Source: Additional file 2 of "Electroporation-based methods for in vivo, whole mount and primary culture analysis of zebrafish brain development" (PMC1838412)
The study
The authors develop a protocol for putting plasmid DNA into the brain of zebrafish embryos with electric pulses, on one side or both, so that labelled neurons can be followed in the living animal, in explants or in isolated brains.

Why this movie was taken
It tests whether the method allows live imaging of axons. A 2.5 dpf embryo had been electroporated on one side of the brain with pHuC:GAL4/pUAS:EGFP; the neuronal HuC promoter drives GAL4, which switches on EGFP. Bright signal (greyscale) is EGFP in transfected neurons and their processes; untransfected tissue is unlabelled. The region is the habenular commissure, in the dorsal diencephalon. Single panel; each frame is a confocal z-projection, 7.5 min apart, 111 frames (about 14 h). The related still series in the paper was imaged at room temperature. No clock or scale bar is printed; the orientation and the position of the midline are not given for this file.

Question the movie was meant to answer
How do labelled commissural axons and their growth cones behave over time in the living brain?

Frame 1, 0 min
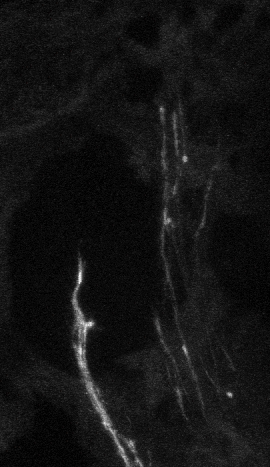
The habenular commissure is a dorsal diencephalic tract where axons cross between the two sides of the brain. In zebrafish, forebrain neurons outside the habenulae, in the eminentia thalami and pallium, send axons to the habenulae, some of them on both sides (PMC2666075). This frame shows no cell bodies, so the source of these axons is open. HuC drives GAL4 and hence EGFP only in transfected neurons, so unlabelled axons may lie alongside. Elsewhere, commissural growth cones advance by extending actin-rich filopodia, gripping the substrate or neighbouring axons, and consolidating microtubules behind them. The movie tests whether that can be followed in the living brain.

At the start, several labelled axons already run together as a thick fascicle, its separate strands just resolvable. It reaches out into a dark gap between areas of faint tissue glow; whether this gap is fluid or just dimmer tissue is open. The fascicle narrows to a single fine tip, as if one or a few leading axons extend beyond the rest, and a short side process projects partway along: a branch, or another axon's growth cone leaving the bundle. Beside it, thinner, dimmer axons run roughly parallel and loosely spaced, some with bright swellings that could be growth cones, varicosities or transported cargo. Their apparent ends may be true tips or places where axons leave the imaged depth. Direction and motility cannot yet be judged.

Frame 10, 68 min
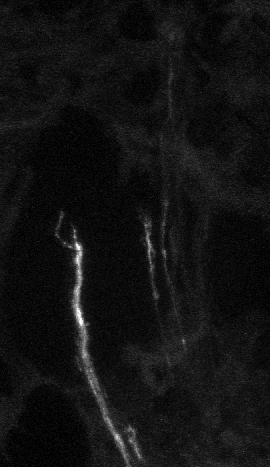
The commissural axons are growing, all in the same direction but at different rates. The short axon beside the fascicle advances fastest, covering about two-fifths of the fascicle's visible length by 45 min, then slows as fine side processes sprout around its tip, so that end is a true growth cone. A farther tip among the neighbouring axons moves the same way almost as fast until about 45 min, then dims, perhaps passing out of the imaged depth.

The fascicle's leading end gains little. From about 45 min it becomes exploratory: a thin forward process extends and shortens, while a sideways one spreads, shortens and then curls forward. These are probably actin-based filopodia or short branches probing the surroundings. Slower, more complex growth cones are typical of decision points elsewhere, but the midline is unmarked here. Behind the tip, the shaft thickens and straightens, perhaps through microtubule consolidation or follower axons. The earlier side process shrinks to a stub in place, favouring a transient protrusion over a departing growth cone.

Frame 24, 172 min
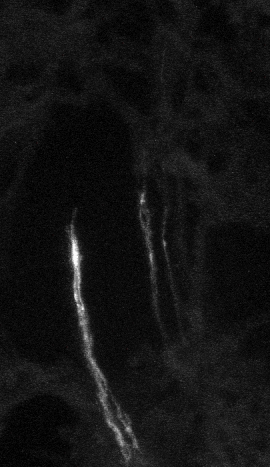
The pioneering tips have mostly stopped gaining ground, while axons behind them seem to be catching up along the same tracks. The fascicle's front stays almost in place: its curled sideways process is withdrawn to a stub by 82 min and gone by 105, and later fine processes fork or reach sideways without lasting. EGFP concentrates just behind this tip, probably because cytoplasm or several axon ends pile up where advance has stalled.

The neighbouring axon forks at 82 min, draws back slightly at 90–98, pushes forward by 105, then hovers. Along its shaft a second swelling appears farther back, lies well behind the tip at 135 min and farther forward by 158, where the shaft looks double; by 172 min two strands run together near the tip. This is probably a follower growth cone using the first axon as its substrate, although a branch or moving cargo could look similar.

Near the fascicle's base, the short neighbouring process meets the bundle, and by 172 min its strand extends farther alongside it. This supports follower axons as one cause of the shaft's thickening.

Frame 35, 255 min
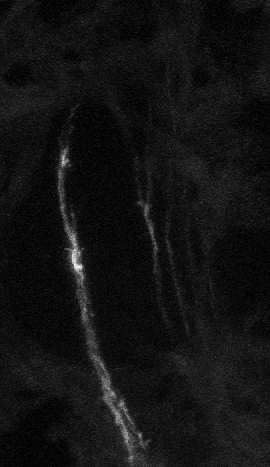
The stalled front of the fascicle has broken into renewed growth, but apparently only some of its axons have left. At 188 min the front splays into a fan of fine processes; at 202 min one long side process ends in a bright bead while a thin process extends forward. By 210 min the side process is gone, and the forward one thickens and advances steadily. By 255 min its new swelling, probably the leading growth cone, has gained about a quarter of the fascicle's earlier visible length, and faint processes reach farther still. This fits selection among exploratory protrusions: one probably gains stable microtubules while its rivals retract.

The EGFP concentration stays at the stall site and keeps sprouting short processes, favouring several axon ends still waiting there over cytoplasm piled up at one tip. A short strand beginning forward from it by 255 min may be a follower.

The neighbouring axon's bright end opens into a fork from about 202–218 min, with both arms reaching forward: either two paired axons separating or one axon branching. A dim thread also extends well ahead of this fork between 195 and 218 min, so at least one axon there has probably gone on, out of the sharpest imaged depth.

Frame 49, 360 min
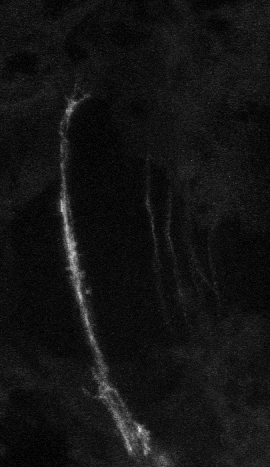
The commissural bundle is growing mainly by reinforcement: its pioneers reach a second slow zone while axons behind them catch up. The leading process fills with EGFP out to the far edge of the dark gap by 262–270 min and then gains almost nothing. A fine, curved tip at 292 min does not last, and the front then splays into short, changing processes while its shaft thickens up to the forked end. The front now lies beside tissue with more diffuse glow, so a change of substrate or cue may be slowing it.

At the former stall site, the EGFP concentration spreads into a long, multistranded stretch. One follower end hovers and sprouts until about 322 min, then moves forward along the pioneer by 345, supporting the idea of waiting axons using it as a track.

Near the base, where the strands enter the dark gap, a side process grows out from about 278 min and persists, perhaps a branch, and the strands there thicken, suggesting more axons are joining.

The neighbouring axon's fork resolves by 270 min: one arm is gone, either retracted or zippered onto the other. Its later distal dimming may reflect imaging depth.

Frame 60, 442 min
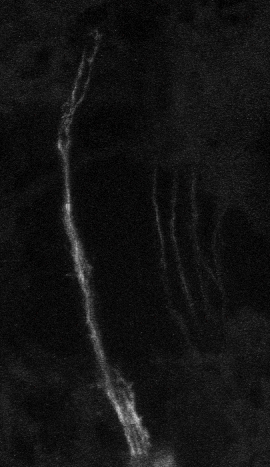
The front of the fascicle has escaped its second slow zone, and at least two labelled strands now lead it. From the splayed tip, two fine processes extend by 375 min and thicken by 390, when most of the ground has been gained. The front then hovers until about 428 min, sprouting short processes, before one strand pushes on to a small bead, probably its growth cone, while the other ends just behind. These could be two axons or two branches of one; the zone did not block growth, only delayed it.

Behind them, a bead with a thin forward process stands off the shaft at 398 min and a second strand is separate there at 405; its visible end then lies farther back at 412 and 428, so this probable follower seems to retreat or rejoin the bundle. Near the base, fresh ends move forward along the fascicle, while the side process there dwindles, weakening the branch idea.

The neighbouring axons now fade at nearly the same level, so these ends probably mark where they leave the imaged depth, not growth cones.

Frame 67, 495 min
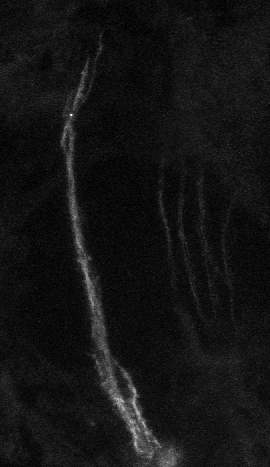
Growth has shifted to the followers: the leading axons make no net progress, while new axons join the fascicle near its base. There, one strand's end separates from the shaft at 458 min, sends processes away from the bundle at 465 and 480, then draws them in around a bright bead by 488. By 495 min the bead is gone and a smoother strand bridges to the shaft. This is probably a growth cone sampling the surroundings, then adhering to the older axons and using them as its track. The shaft just ahead also broadens, consistent with other ends moving along it. On the opposite side, a process lengthens at 450 min and then shortens, suggesting a transient protrusion.

At the second slow zone, short side processes come and go, EGFP builds up by 480 min, and the shorter leading strand thickens. Followers are probably reaching this site too, though cytoplasm could be accumulating there instead. The longer strand becomes thin and loses its clear terminal bead, so its growth cone has either slimmed or left the imaged depth.

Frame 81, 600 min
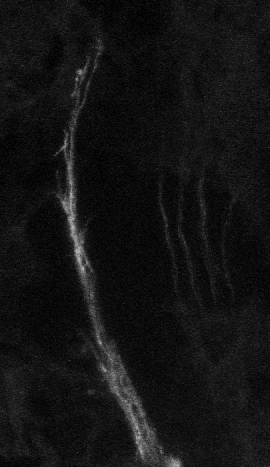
Growth is now carried by followers: a group of labelled axon ends appears to move along the middle of the fascicle while the leaders' clear ends make no net progress. From 532 to 585 min, an EGFP-rich stretch sprouting short processes moves forward along the shaft. Its front flares away from the shaft from about 555 min and stops gaining ground by 600, with a second bright, splayed stretch behind it. The moving processes favour growth cones using older axons as track, rather than a passing bolus of cytoplasm, though individual axons cannot be separated.

Near the base, the bridging strand stays apart until 532 min, then merges into a broader, multistranded bundle by 548. This supports zippering, probably through axon–axon adhesion. A sideways process opposite curls at 510–532 min and is then gone, another failed probe.

At the second slow zone, a small loop closes by 562 min, yet a forked process is there at 600, so exploration continues. Among the distal strands, a shorter, EGFP-rich one comes close behind the longest at 585–592 min, as if catching up, but by 600 it ends in a bead slightly farther back. The neighbouring axons are essentially unchanged.

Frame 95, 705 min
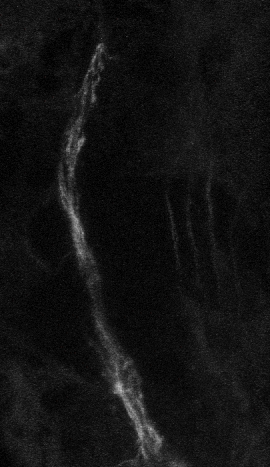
Followers are now filling much of the fascicle, turning a thin pioneer path into a multistranded tract, although one distal strand retracts. Its bright bead slips back toward the second slow zone between 600 and 630 min and is gone by 645, as expected if that axon or branch withdraws. The leaders' clear ends gain nothing, but a blurred continuation now lies ahead of them, so some axons have probably grown on outside the sharpest imaged depth.

At the mid-fascicle flare, EGFP condenses into a compact end by 615 min. A strand runs forward beside the shaft at 638, but a blunt end stands apart there at 652 and sprouts a sideways process at 668. Either one follower advanced and partly withdrew, or a second arrived behind it. By 690 min strands bridge this gap again, and by 705 several reach a bright end farther forward, probably a growth cone that used the older axons as track. Beyond the second slow zone, the remaining strands thicken and lie at similar lengths, supporting catch-up by followers.

Near the base, another cohort probably arrives: branched processes appear at 652–668 min, one very long process probes sideways at 675–682, and it shortens into a bright node with radiating processes at 690, mostly withdrawn by 705. Brief probing followed by return to the bundle again suggests that adhesion to older axons wins over the surrounding tissue. The neighbouring axons show no clear growth.

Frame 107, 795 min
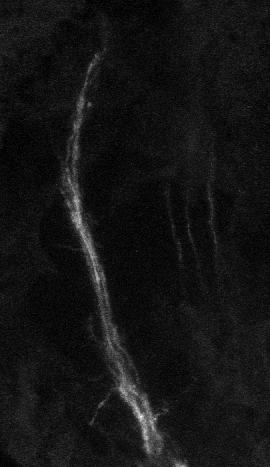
The commissural tract is consolidating: the previously dim stretch between the base and mid-fascicle now holds several parallel, well-resolved strands, as expected if followers have threaded along the older axons. Some of the jump in sharpness by 720 min may be focus. In mid-fascicle, a bead and a side process appear at 765 min and a bristling, EGFP-rich node at 780; by 795 the shaft is smooth again apart from one fine process. This is probably another follower growth cone pausing to probe, then moving on or rejoining the bundle.

Beyond the second slow zone, the separate strands draw into a slimmer bundle, suggesting zippering. Its clear end lies slightly farther back by 795 min, while the blurred continuation stays ahead of it. The leaders have therefore probably passed below or above the sharp depth rather than simply stopped.

Near the base, a curled process is withdrawn between 720 and 735 min. A short process at 780 is much longer by 795, with another opposite, and farther along a forward-slanting process has stood off the bundle since about 758: fresh probing by arriving growth cones or new branches. The neighbouring axons are essentially unchanged.

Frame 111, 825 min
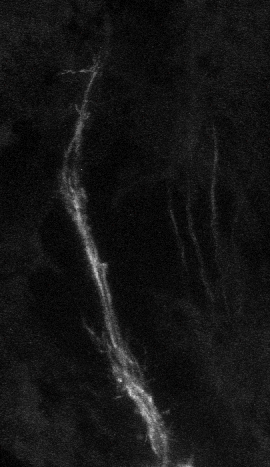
The commissural tract ends the recording still being explored and reinforced, with probing at its base, middle and front but no clear advance of its sharply imaged front. Near the base, the long side process shortens and curls by 802 min, reaches out again at 810, becomes blunt at 818 and is nearly gone by 825. A tuft of fine processes just ahead of it rises and collapses over the same period, leaving a bright bead on the bundle. A forward-slanting process farther along persists instead, perhaps a follower growth cone or branch not yet zippered on.

In mid-fascicle, a blunt strand end stands beside the shaft at 818 and 825 min, and another farther ahead shifts slightly forward, so followers are probably still using the tract.

At the front, a sideways process appears between 818 and 825 min, so a motile growth cone or a side branch remains within the imaged depth, although blurred axon continues ahead of it.

One neighbouring axon brightens beyond the level where it had faded, and its clear end reaches farther forward at each step from 802 to 825 min. The others stay the same, which favours a follower growing along it over a general focus change, though a local tilt into focus is possible.

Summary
Commissural axons grow by sending out exploratory processes, keeping a few and retracting the rest. Later axons can then use the earlier ones as a track. At 0 min a labelled fascicle tapers to a fine tip within a dark gap between areas of faint tissue glow. That tip stalls until about 188 min, splays, and sends one process forward, which reaches the far edge of the gap by about 262 min. The front then gains almost nothing until about 368 min, gains most of its next step by 390 with at least two strands, and reaches its farthest clear position at about 442–465 min. Later its clear end falls slightly back, while from about 600 min a blurred continuation lies ahead of it, so some leaders have probably grown on outside the sharp depth.

From about 450 min, what can be seen is mainly reinforcement. Bright, bristling ends move along the shaft, new strands join near the base, and by 705 min the fascicle is multistranded almost throughout. Not every strand stays: one distal bead retreats and vanishes between 600 and 645 min. Probing continues to 825 min. The neighbouring axons grow early and then change little, except for one that brightens and reaches farther at 802–825 min. Adhesion between axons and microtubule consolidation probably underlie this, but neither was labelled.

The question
The movie answers partly. It shows clearly that the labelled front in the living brain advances in bursts, separated by pauses with splaying, side processes and retraction: stalled to 188 min, advancing to about 262, paused to 368, advancing to 390 with a smaller step by 442. It also shows that labelled axons remain traceable and motile for about 14 h, with a new side process at the front at 825 min. Followers using earlier axons as track are strongly suggested at 345, 532–585 and 690–705 min, but individual axons cannot be separated within the bundle. Behaviour of the leaders after about 600 min is uncertain because they probably leave the sharp depth. Midline crossing, cell identity, absolute speed and the cause of pausing are unanswered, because midline, resolved cell bodies and scale are not given.

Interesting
First, leaders stall at two places, within the dark gap and at its far edge, and EGFP-rich, sprouting ends gather at both. This could mark local cues or a change of substrate, perhaps the midline. Pauses at a crossing are not universal: axons can stall for hours at the optic chiasm but were not seen to pause while crossing the chick floor plate (PMC8248161). I am moderately sure of the pauses and unsure of their cause. Mapping several embryos with midline and glial markers, then disturbing candidate guidance cues, would test it.

Second, processes leaving the bundle usually shrink or rejoin it within tens of minutes (458–495, 652–705, 802–825 min). Axon–axon adhesion may outcompete the surrounding tissue. In the zebrafish midbrain, growth cones that stray into surrounding tissue pull back, and loss of the adhesion molecule TAG-1 weakens contacts between axons (PMC2278142). I am moderately sure of the pattern here. Sparse two-colour labelling, ablation of the pioneers, or loss of adhesion molecules would test whether followers need the track.

Third, labelled strands accumulate late near the base, perhaps as successive cohorts of axons, and much of the later side sprouting is near where the strands enter the dark gap. Delayed EGFP expression could brighten axons already there, but the moving ends favour real arrival for at least some. Branching is also possible. I am fairly unsure of the number. Photoconverting single cell bodies and tracing their axons would separate these.

